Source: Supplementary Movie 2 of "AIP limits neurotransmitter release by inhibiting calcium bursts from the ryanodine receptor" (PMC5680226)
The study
The authors study AIPR-1, the C. elegans counterpart of the human protein AIP, and test what it does in neurotransmitter release at the neuromuscular junction and whether the ryanodine receptor (RYR-1) or the voltage-gated calcium channel UNC-2 is involved.

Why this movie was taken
It is one of six thrashing movies, one per genotype (wild type, aipr-1, ryr-1, unc-2 and two double mutants). This one shows a single young adult hermaphrodite carrying aipr-1(zw86), a splice-site mutation. The worm is in about 60 µl of M9 buffer spread on an agar plate without bacteria, filmed after 1 min of recovery. Greyscale view through a stereomicroscope, one panel, no fluorescent marker. A motorised stage keeps the worm near the centre, so the background can shift. The assay was recorded at 15 frames per second for 1 min; this file has 150 frames, and which part of the recording it covers is not stated. No clock or scale bar. A thrash was counted as one head bend toward one side of the body axis.

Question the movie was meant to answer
How does an aipr-1(zw86) worm move in liquid, and at what rate does it thrash compared with the other genotypes?

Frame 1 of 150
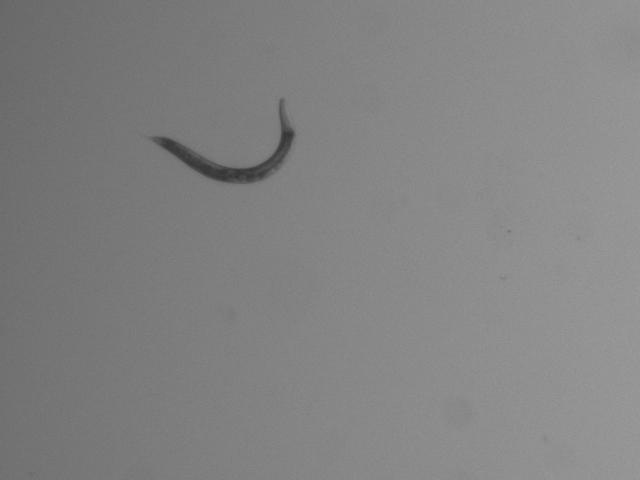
This is a single young adult *C. elegans* swimming in a thin layer of buffer, and what it tests is how well motor neurons drive muscle. Ventral cord cholinergic neurons excite body-wall muscle on one side while GABAergic neurons relax the opposite side, and alternating dorsal and ventral contraction bends the body. In liquid, wild-type worms typically make rapid C-shaped bends, with proprioceptive feedback helping to pass each bend along the body. Each thrash therefore depends on transmitter release, which calcium entry through UNC-2 triggers and calcium released from stores through RYR-1 can modify. This worm carries a splice-site mutation in *aipr-1*, so its thrash rate asks whether losing normal AIPR-1 changes that output; rate alone cannot separate a synaptic cause from a muscle one.

The worm is now held in a deep single bend, with muscle along the inner side of the curve presumably shortened and the opposing muscle stretched. The pale, narrow end is probably the head, since the clear pharynx lies ahead of the dark, granular intestine, and the other end tapers to a fine tail. The curvature is strongest in the front half. The posture fits swimming, but one frame gives neither rate nor direction, and dorsal and ventral cannot be told apart.

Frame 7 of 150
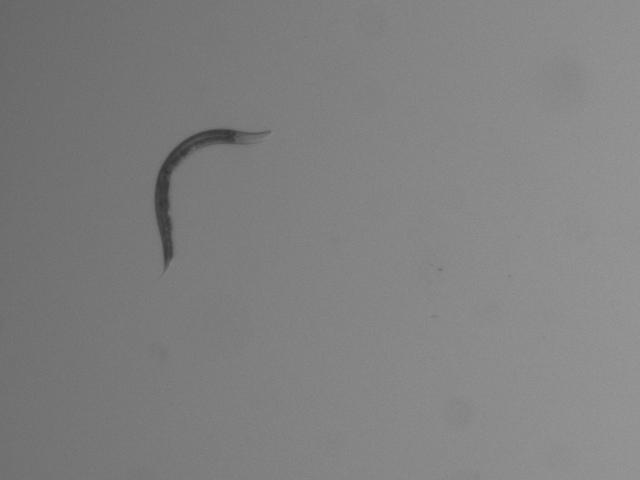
The worm swims in a sustained rhythm, so its motor circuit and both sets of body-wall muscle are working. Its front half swings to the opposite side, back into a deep bend like the first, then across again, making three reversals in six frame steps, or about four frames per full cycle. The head turns first while the rear still holds the old bend, giving brief S shapes before the rear follows. This head-to-tail wave fits forward swimming and supports calling the pale end the head.

Such handover probably needs cholinergic excitation on one side timed with GABAergic relaxation of the other, with proprioception carrying each bend rearward. At 15 frames per second this is nearly four cycles per second. The wild-type worm in the companion movie takes about seven frames per cycle, close to two per second and near the rate usual for wild type, so the frame rate is plausible and the fast beat belongs to this *aipr-1* worm. Stronger or more quickly renewed motor drive could produce it, but rate alone cannot place the change in neuron or muscle.

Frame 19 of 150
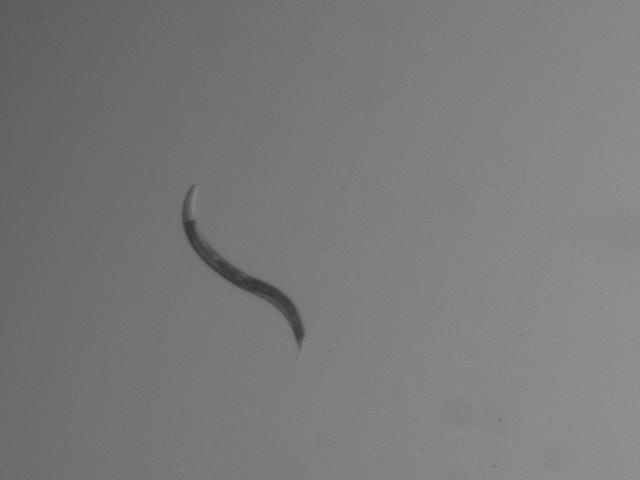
The motor circuit keeps its rhythm without a pause. The front half changes sides six times in 12 frame steps, so the cycle stays at about four frames, the same as before. Nothing suggests fatigue or failing drive, which would appear as weakening bends or pauses, although so short a stretch says little about fatigue.

The bends propel the worm: judged against specks in the buffer, it advances headward by perhaps a quarter of a body length in three cycles. By the end the front curves one way and the rear the other, so the handover of excitation and relaxation still reaches the tail. The head also curls more tightly toward one side than the other in most of these cycles, and the body axis has rotated about 70° toward that side. The bias lies in the head and neck, where bends on one side are about twice as strong; midbody bends differ much less. Muscle drive is probably stronger there, which can steer the worm; this need not reflect the *aipr-1* mutation.

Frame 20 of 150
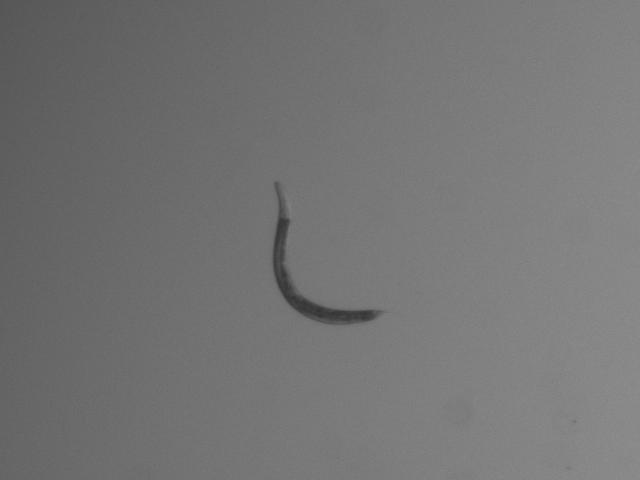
The motor circuit passes one bend rearward while the head starts the next. In the previous frame the front half curved to one side and the rear to the other. Now the front's curvature has moved into the midbody and rear, the old rear bend has gone, and the body forms a single C. The head tip, along the pharynx, has begun to tilt the opposite way. Muscle on the inner side of the C is presumably contracting as the opposite muscle relaxes, while head motor circuits switch sides first. In crawling worms, B-type cholinergic motor neurons sense the bend ahead and activate their own segment, and something similar probably acts here.

Against specks in the buffer, the head barely moves while the midbody swings outward and the tail sweeps in; the apparent sideways jump is mostly stage motion. This fits about a quarter of the four-frame cycle, so coordination persists in this mutant, but one step adds nothing about rate.

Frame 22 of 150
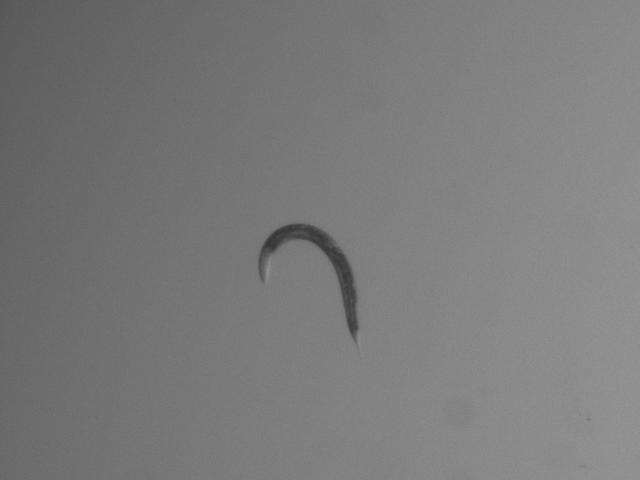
The motor circuit completes one thrash, carrying the bend to the other side of the body. The slight counter-tilt of the head in the previous frame was the start of this reversal: the head first curls hard while the rear keeps the old bend, making an S, then the curl deepens across the front half as the rear almost straightens. Against specks in the buffer, the head sweeps about half a body length while the midbody moves the opposite way, probably recoiling against the fluid.

In two steps, muscle that was shortened along the midbody has lengthened and its opponent has contracted. From other work, muscle relaxes this way when excitation stops, GABA inhibits it and pumps clear its calcium. Calcium handling in this *aipr-1* worm therefore still allows quick relaxation, although muscle's own ryanodine receptors could also be affected. The half-cycle matches the earlier four-frame rhythm, so the beat is unchanged.

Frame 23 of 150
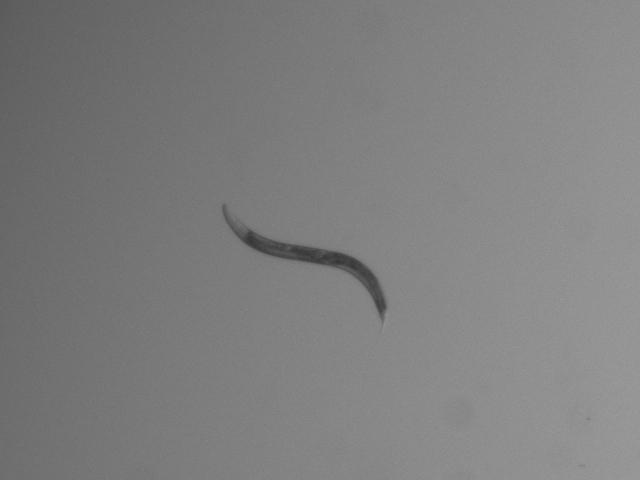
The motor circuit now drives opposite bends at the two ends of the body at once. The deep curl of the front half has moved into the rear, and the head and neck have already bent the other way, leaving the midbody nearly straight where control changes sides. On each flank, muscle is presumably contracted at one end and relaxed at the other, so transmitter release must be timed locally along the ventral cord. Excess tonic release would tend to blur that separation, but this *aipr-1* worm keeps it; smaller changes in release would not show here.

The specks stay put, so the motion is the worm's own: the head sweeps back about two-fifths of a body length, much farther than the tail. The front-rear opposition seen four frames earlier has returned, completing another cycle at the unchanged beat.

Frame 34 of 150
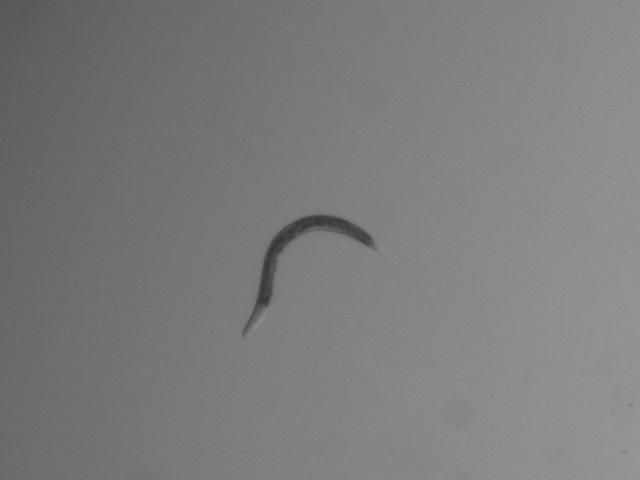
The motor circuit keeps passing bends rearward and now steers the worm in an arc. From frame 23 the front and rear swap opposite bends every two steps, and the same pose (head curled, rear bent the other way) returns at frames 25, 29 and 32. The last cycle appears to take three steps only because the worm goes through half a cycle, about twice the usual quarter, between frames 30 and 31. Every other step here is an ordinary quarter cycle, so one image was probably lost there and the beat itself did not quicken. The bends before and after travel head to tail, and the worm keeps advancing headward against the specks, by about a quarter of a body length, so no reversal is needed to explain it.

The head bends deeply toward one side and only weakly toward the other, and the body axis turns about 40° toward the deep side between frames 25 and 32. Head motor neurons are probably driving neck muscle unevenly, a bias also used in normal steering. In the current frame this bend fills the midbody and rear while the head straightens, so transmission in this *aipr-1* worm still sustains full-length waves.

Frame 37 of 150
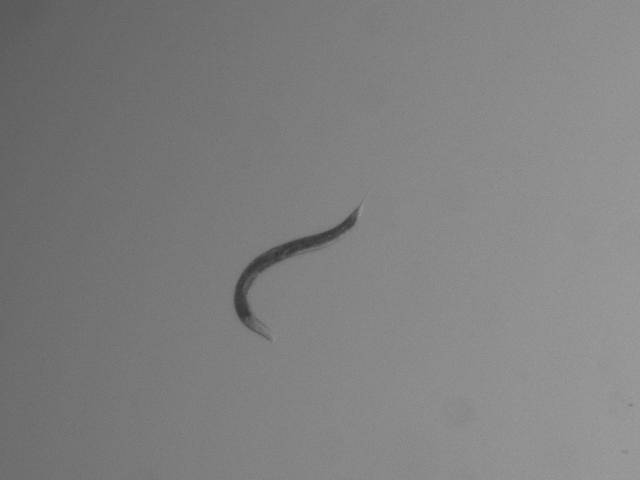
The head motor circuit starts each new bend before the ventral cord has cleared the last one, so the worm carries overlapping waves. The front half first bends toward the shallow side while the tail keeps the old curve, and the pharynx region already arches slightly back. One step later that bend sits in the midbody and rear and the head has reversed. The new bend then deepens through the front, leaving only a slight counter-curve near the tail. In *C. elegans*, nerve-ring motor neurons such as SMD and RMD drive head and neck muscle, probably initiating the bends that the cord relays here.

Because the bend can be followed rearward step by step, this supports a forward wave. After three steps the worm has not yet regained its starting pose, so this cycle again fits about four steps, against about seven in the wild-type movie. The steering bias also persists: the front curls harder toward the earlier deep side. This *aipr-1* worm's bends show no weakening at the faster beat.

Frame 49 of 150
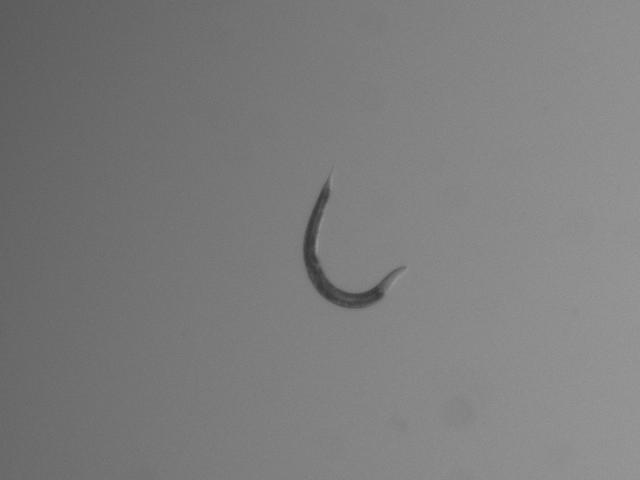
The motor circuit keeps passing forward waves, and its timing stays near four steps per cycle apart from one jump late in the interval. From frame 37 to 45 the head swaps sides every two steps, while the tail half holds the opposite bend. Between frames 45 and 46 the whole body then moves through half a cycle in one step, about twice the usual quarter, so at frame 47 one bend fills most of the body and the head tip already tilts back. The same jump occurred exactly 15 frames earlier, and the steps around it are ordinary. A regularly missing image explains this better than a sudden quickening of the motor rhythm. By the current frame the mirror-image C has formed.

Before the stage moves in the last steps, the worm advances roughly a fifth of a body length in two cycles and turns about 50° toward the deep side. The neck drive is probably still uneven. Full-depth bends on both sides show that this *aipr-1* worm's neuromuscular transmission still sustains strong contraction.

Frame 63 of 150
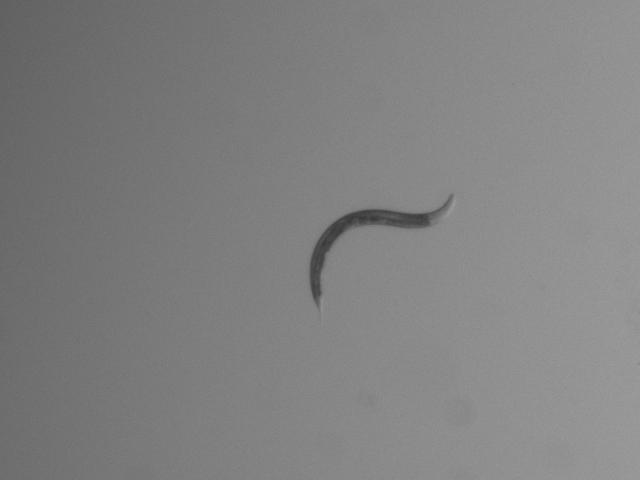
The motor circuit keeps relaying forward waves at the same beat. Frames 54 and 58, one cycle apart, share a pose: the rear curves one way while the head has already begun the opposite bend. Three nominal cycles after frame 49, the same-sided bend returns but lies slightly nearer the tail. That offset comes from one half-cycle step between frames 60 and 61, 15 frames after the last such jump. An image is therefore probably missing at regular intervals, and the worm's own cycle is a little over four frames, not under.

The body alternates between C and S shapes. In other work, swimming waves are longer than the body (PMC4277086), so both are phases of one wave, and the flatter S need not mean weaker muscle drive.

Until the stage shifts at the end, the worm advances about a third of a body length headward against small specks. Its axis turns roughly 80° over three cycles, toward the side that was concave in frame 49, where head and neck bends are deeper; midbody bends are nearly equal on the two sides. Uneven head and neck drive probably steers it. This *aipr-1* worm shows no pause or obvious fatigue.

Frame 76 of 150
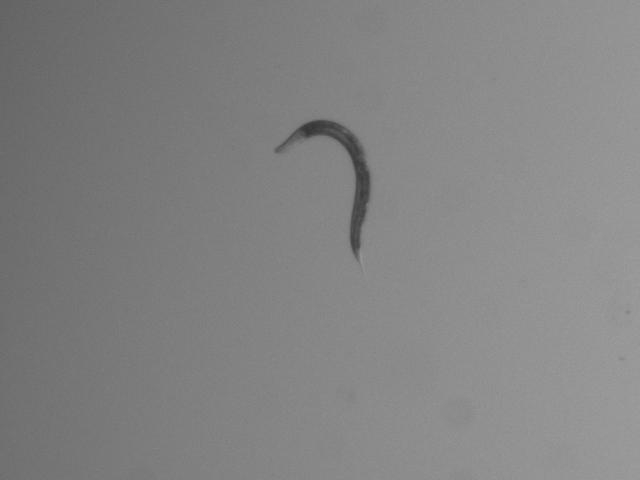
The motor circuit keeps its beat, with about six and a half thrashes in 13 steps. The worm repeats its poses at frames 63 and 67 and at 65 and 69, each repeat slightly behind phase, as a cycle a little longer than four frames predicts. Frame 76 runs ahead of 72 because the body passes through nearly half a cycle between frames 75 and 76, another jump 15 frames after the last. The rhythm itself is steady, and the jumps probably mark missing images.

The worm now carries a deep front bend, with a faint opposite bend left near the tail. Against specks that stay still from frame 65, its body advances headward by over a quarter of its length by frame 76. Its axis turns about 25° per cycle toward the side where the head curls harder, so uneven head and neck drive probably still steers it.

Worm motor neurons are known to release transmitter in a graded way, so this rhythm needs continual vesicle resupply. Bends stay deep, with no sign that this *aipr-1* worm is depleting its vesicles, though modest changes in release would be hidden.

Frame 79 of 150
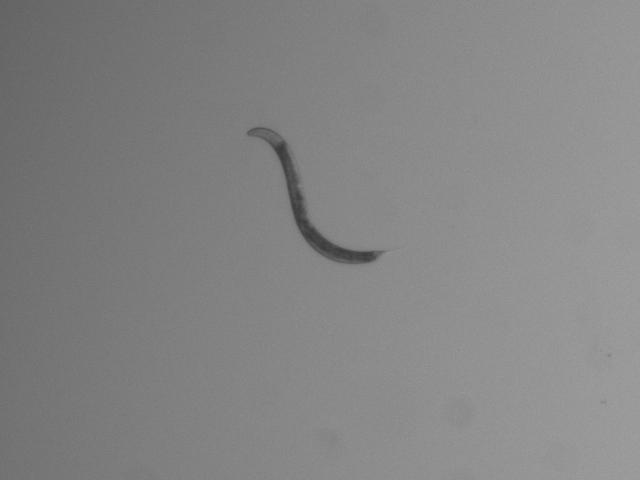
The motor circuit runs through about three-quarters of a cycle, a quarter per step. The deep front bend slides into the rear as the head bends the other way. That new bend then fills the front half, leaving a slight old curve near the tail, and finally occupies the rear while the head curls back. The S now is nearly the mirror image of the one two steps earlier, so each flank takes its turn and the four-frame beat holds. The opening front bend is deeper than its successor on the other side, in keeping with the uneven head and neck drive.

In other work, worm body-wall muscle fires calcium action potentials through the L-type channel EGL-19, amplified by ryanodine-receptor stores. Such excitation probably powers these bends, so this *aipr-1* muscle remains responsive, though transmitter release could still be abnormal. Allowing for stage motion, the worm gains perhaps a tenth of a body length headward.

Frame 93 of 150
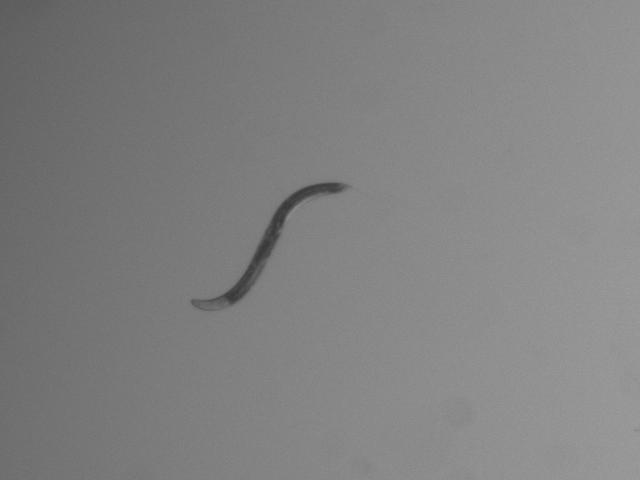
The motor circuit holds its beat, completing about three and a half cycles, or seven thrashes, in 14 steps. The worm repeats a deep front bend with a weak opposite rear bend at frames 84 and 88, and its S is now nearly the mirror image of that at frame 79. Between frames 90 and 91 it swaps one S for the mirror-image S, half a cycle in a single step. This comes 15 frames after the previous jump, with ordinary steps on either side, so it again points to a missing image and not to a burst of motor drive.

The neck still curls harder toward the same side, and the body axis turns about 25° toward it per cycle, so the uneven drive is persistent. Until the stage shifts near the end, the worm gains about a tenth of its length per cycle against still specks. At this scale viscosity strongly damps coasting, so progress needs a fresh wave each cycle.

If *aipr-1* loss changed acetylcholine and GABA release together, their opposing effects on muscle might partly balance and leave such alternation intact. That is a guess, and this movie cannot test it.

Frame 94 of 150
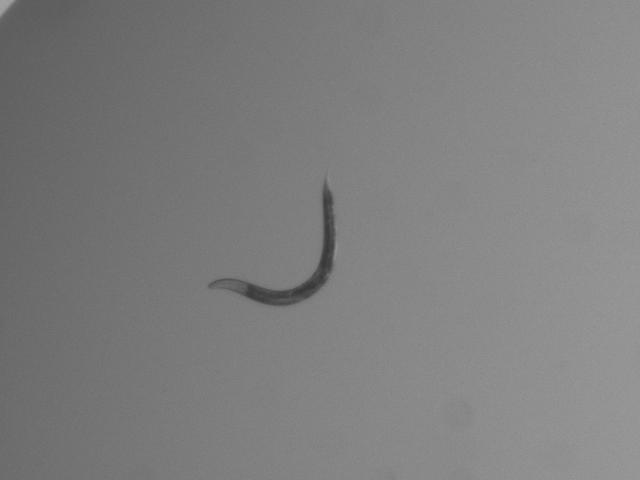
The motor circuit passes the front bend rearward while the head begins the opposite one, turning the S into a nearly single-sided curve in about a quarter cycle. The bend that lay behind the head now peaks in the midbody, the rear has lost its old counter-bend and is almost straight, and the pharynx region has tilted back.

Muscle on the formerly concave rear flank has lengthened within this step. In other work, worms lacking GABA transmission swim with slower undulations, and slower switching-off of muscle is one of several proposed reasons (PMC7986531), so inhibition probably contributes to the fast release here. This *aipr-1* worm therefore shows no obvious slowing of relaxation, although a partial change in GABA release could be hidden.

Allowing for a stage shift, the midbody swings outward and the tail sweeps inward farther than the head moves.

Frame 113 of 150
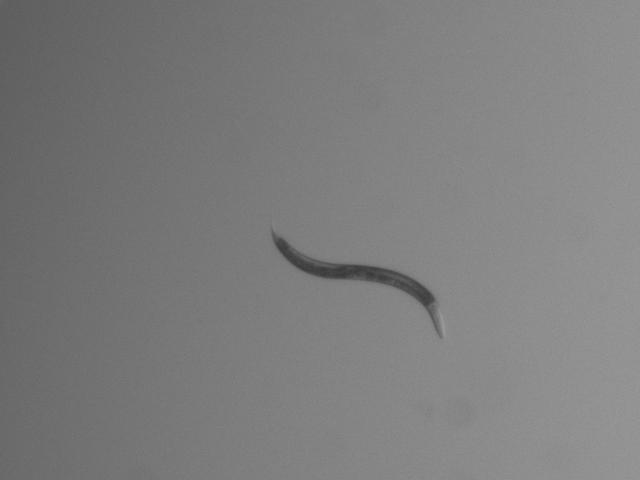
The motor circuit keeps forward swimming going and steers the worm through a long arc, completing nearly five cycles, or between nine and ten thrashes. Near-matching poses recur 16 frames apart: a midbody bend with the head turning back (94 and 110) and opposed front and rear bends (97 and 113), the later one slightly further along. Bends run from head to tail at each ordinary step, a quarter cycle at a time, and none runs backward. Between frames 105 and 106 the body switches from one broad bend to the opposite one in a single step, 15 frames after the last jump, so an image is probably missing there too.

The worm advances headward by about a quarter of its length between frames 94 and 107, before the stage shifts. This supports forward propulsion.

The body axis turns roughly 100° toward the familiar deep side, where front bends remain stronger while midbody bends do not. Separate dorsal and ventral head motor neurons, such as SMDD and SMDV, could supply this unequal drive. One *aipr-1* worm cannot show whether the mutation contributes, and its bends show no obvious fatigue.

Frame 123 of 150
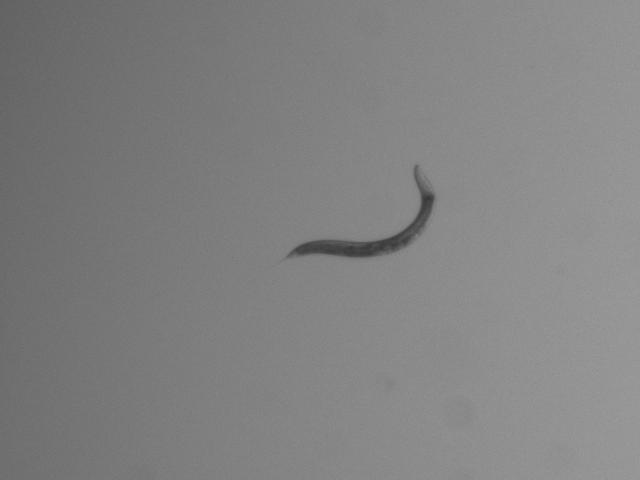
The motor circuit keeps sending full-length forward waves, about two and a half cycles in ten steps, and still drives both flanks strongly. The front bend at frame 115 fills the midbody by 116, then the mirror-image C forms at 118 as the pharynx region tips back. The worm now bends its front half deeply, with only a slight counter-curve left near the tail.

The regular timing jump recurs: the body swaps one C for its near mirror image between frames 120 and 121, half a cycle in one step and 15 frames after the previous one. Muscle and neurons are unlikely to double their pace for a single thrash at such exact intervals, so a missing image is the better explanation.

Until the stage shifts after frame 121, the worm gains about a quarter of a body length headward. From 116 to 123 its axis turns roughly 40° toward the side with the deeper head and neck bends, so unequal drive persists. Even the weaker side bends through about 100°. The hydrostatic skeleton, fluid pressure within an elastic cuticle, probably helps each flank lengthen again. This *aipr-1* worm shows no fading contraction.

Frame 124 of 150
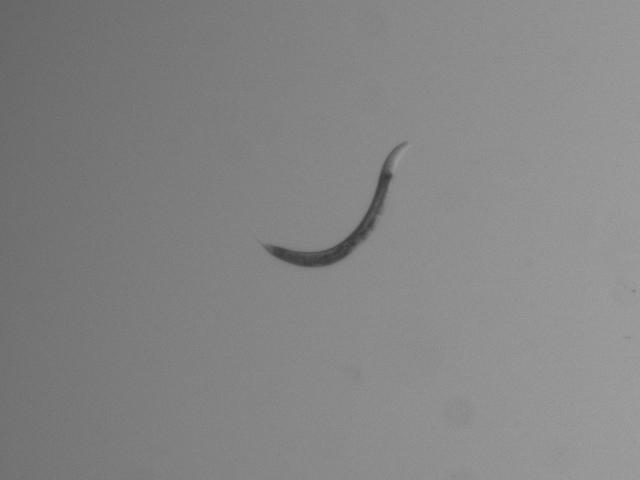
The head motor circuit has already ordered the next bend while the ventral cord finishes the previous one. The deep front bend slides into the midbody and rear, replacing the slight counter-curve near the tail, and the neck behind the pharynx nearly straightens. The pharynx region now arches clearly the other way, a reversal its tip had just begun one step earlier.

From worm anatomy, nerve-ring motor neurons drive the foremost body-wall muscles, neck muscles receive both nerve-ring and cord input, and muscles behind receive cord input only. This pose probably catches the handover between those territories.

Allowing for stage motion, the head sweeps about an eighth of a body length, while the rear midbody swings toward its convex side and the tail moves less. The step is an ordinary quarter cycle, as at frames 19–20, which fits uneven frame spacing rather than a lasting speed-up at frames 120–121. Relay to the tail remains intact in this *aipr-1* worm.

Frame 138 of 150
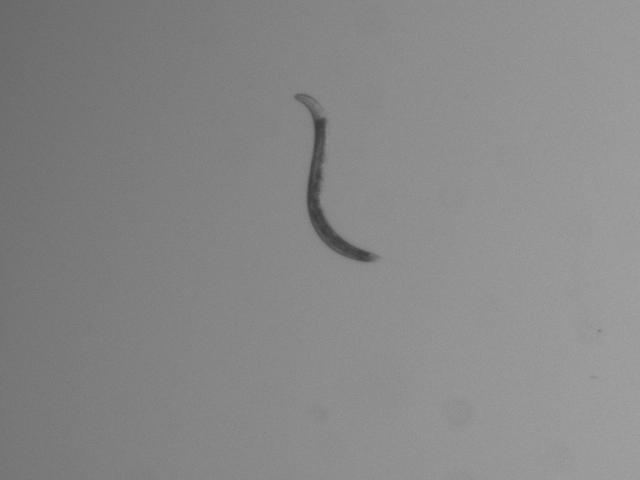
The motor circuit stays committed to forward swimming. Its bend passes to the opposite flank after 14 steps, fitting three and a half cycles, or seven thrashes, at the same beat as frames 79–93. Poses three cycles apart nearly match (124 and 136, 126 and 138). The match holds at 12 frames only because the body passes through nearly half a cycle between frames 135 and 136, the latest of the jumps spaced 15 frames apart; the ordinary cycle is a little over four frames.

The worm gains roughly 0.3 of a body length headward before the stage shifts after frame 136. From other work, AVB interneurons promote the forward state through B-type motor neurons, while AVA promotes reversals. No reversal is evident here, so the forward pathway probably stays dominant.

The body axis turns about 65° toward the usual side over three cycles. Midbody bends are similarly deep on both sides, as they have been for most of the movie, but head and neck bends remain about one and a half times deeper on the turning side. Steering therefore probably still comes from the head and neck and not from the midbody. This *aipr-1* worm's neuromuscular output still shows no fading.

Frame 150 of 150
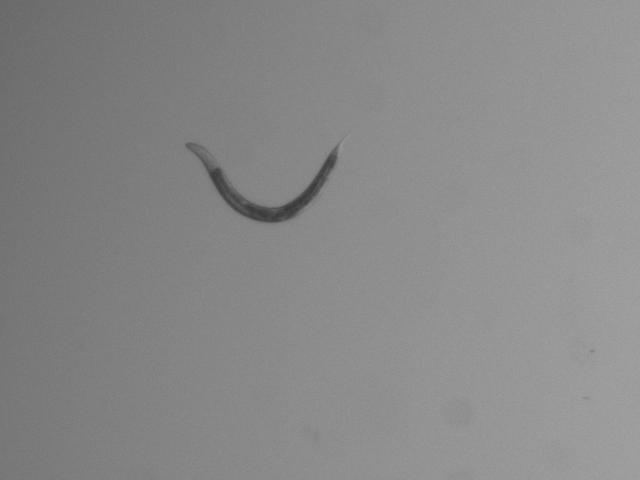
The motor circuit keeps driving forward waves to the end of the movie, completing about three cycles, or six thrashes, in these 12 steps. The bend swaps flanks every two steps. Each same-sided repeat from frame 142 peaks slightly nearer the head, as expected from a cycle of about 4.2 frames when no image is missing. Bends stay deep, which argues against failing muscle drive.

Against specks that stay still from frame 140, the worm advances roughly a fifth of its length in two cycles, and its axis turns about 65° over the whole interval. Its head hooks tightly toward the turning side at frame 147, but now tilts back out of the opposite bend. Uneven head drive therefore probably still contributes to the steering.

The midbody has swapped sides about 75 times in this file, against about 42 in the wild-type movie of the same length. This *aipr-1* worm thus sustains vigorous swimming at about 1.8 times the wild-type worm's rate, with no slowing from start to end. The movie reports neither release nor muscle calcium, so it cannot show which of them changed.

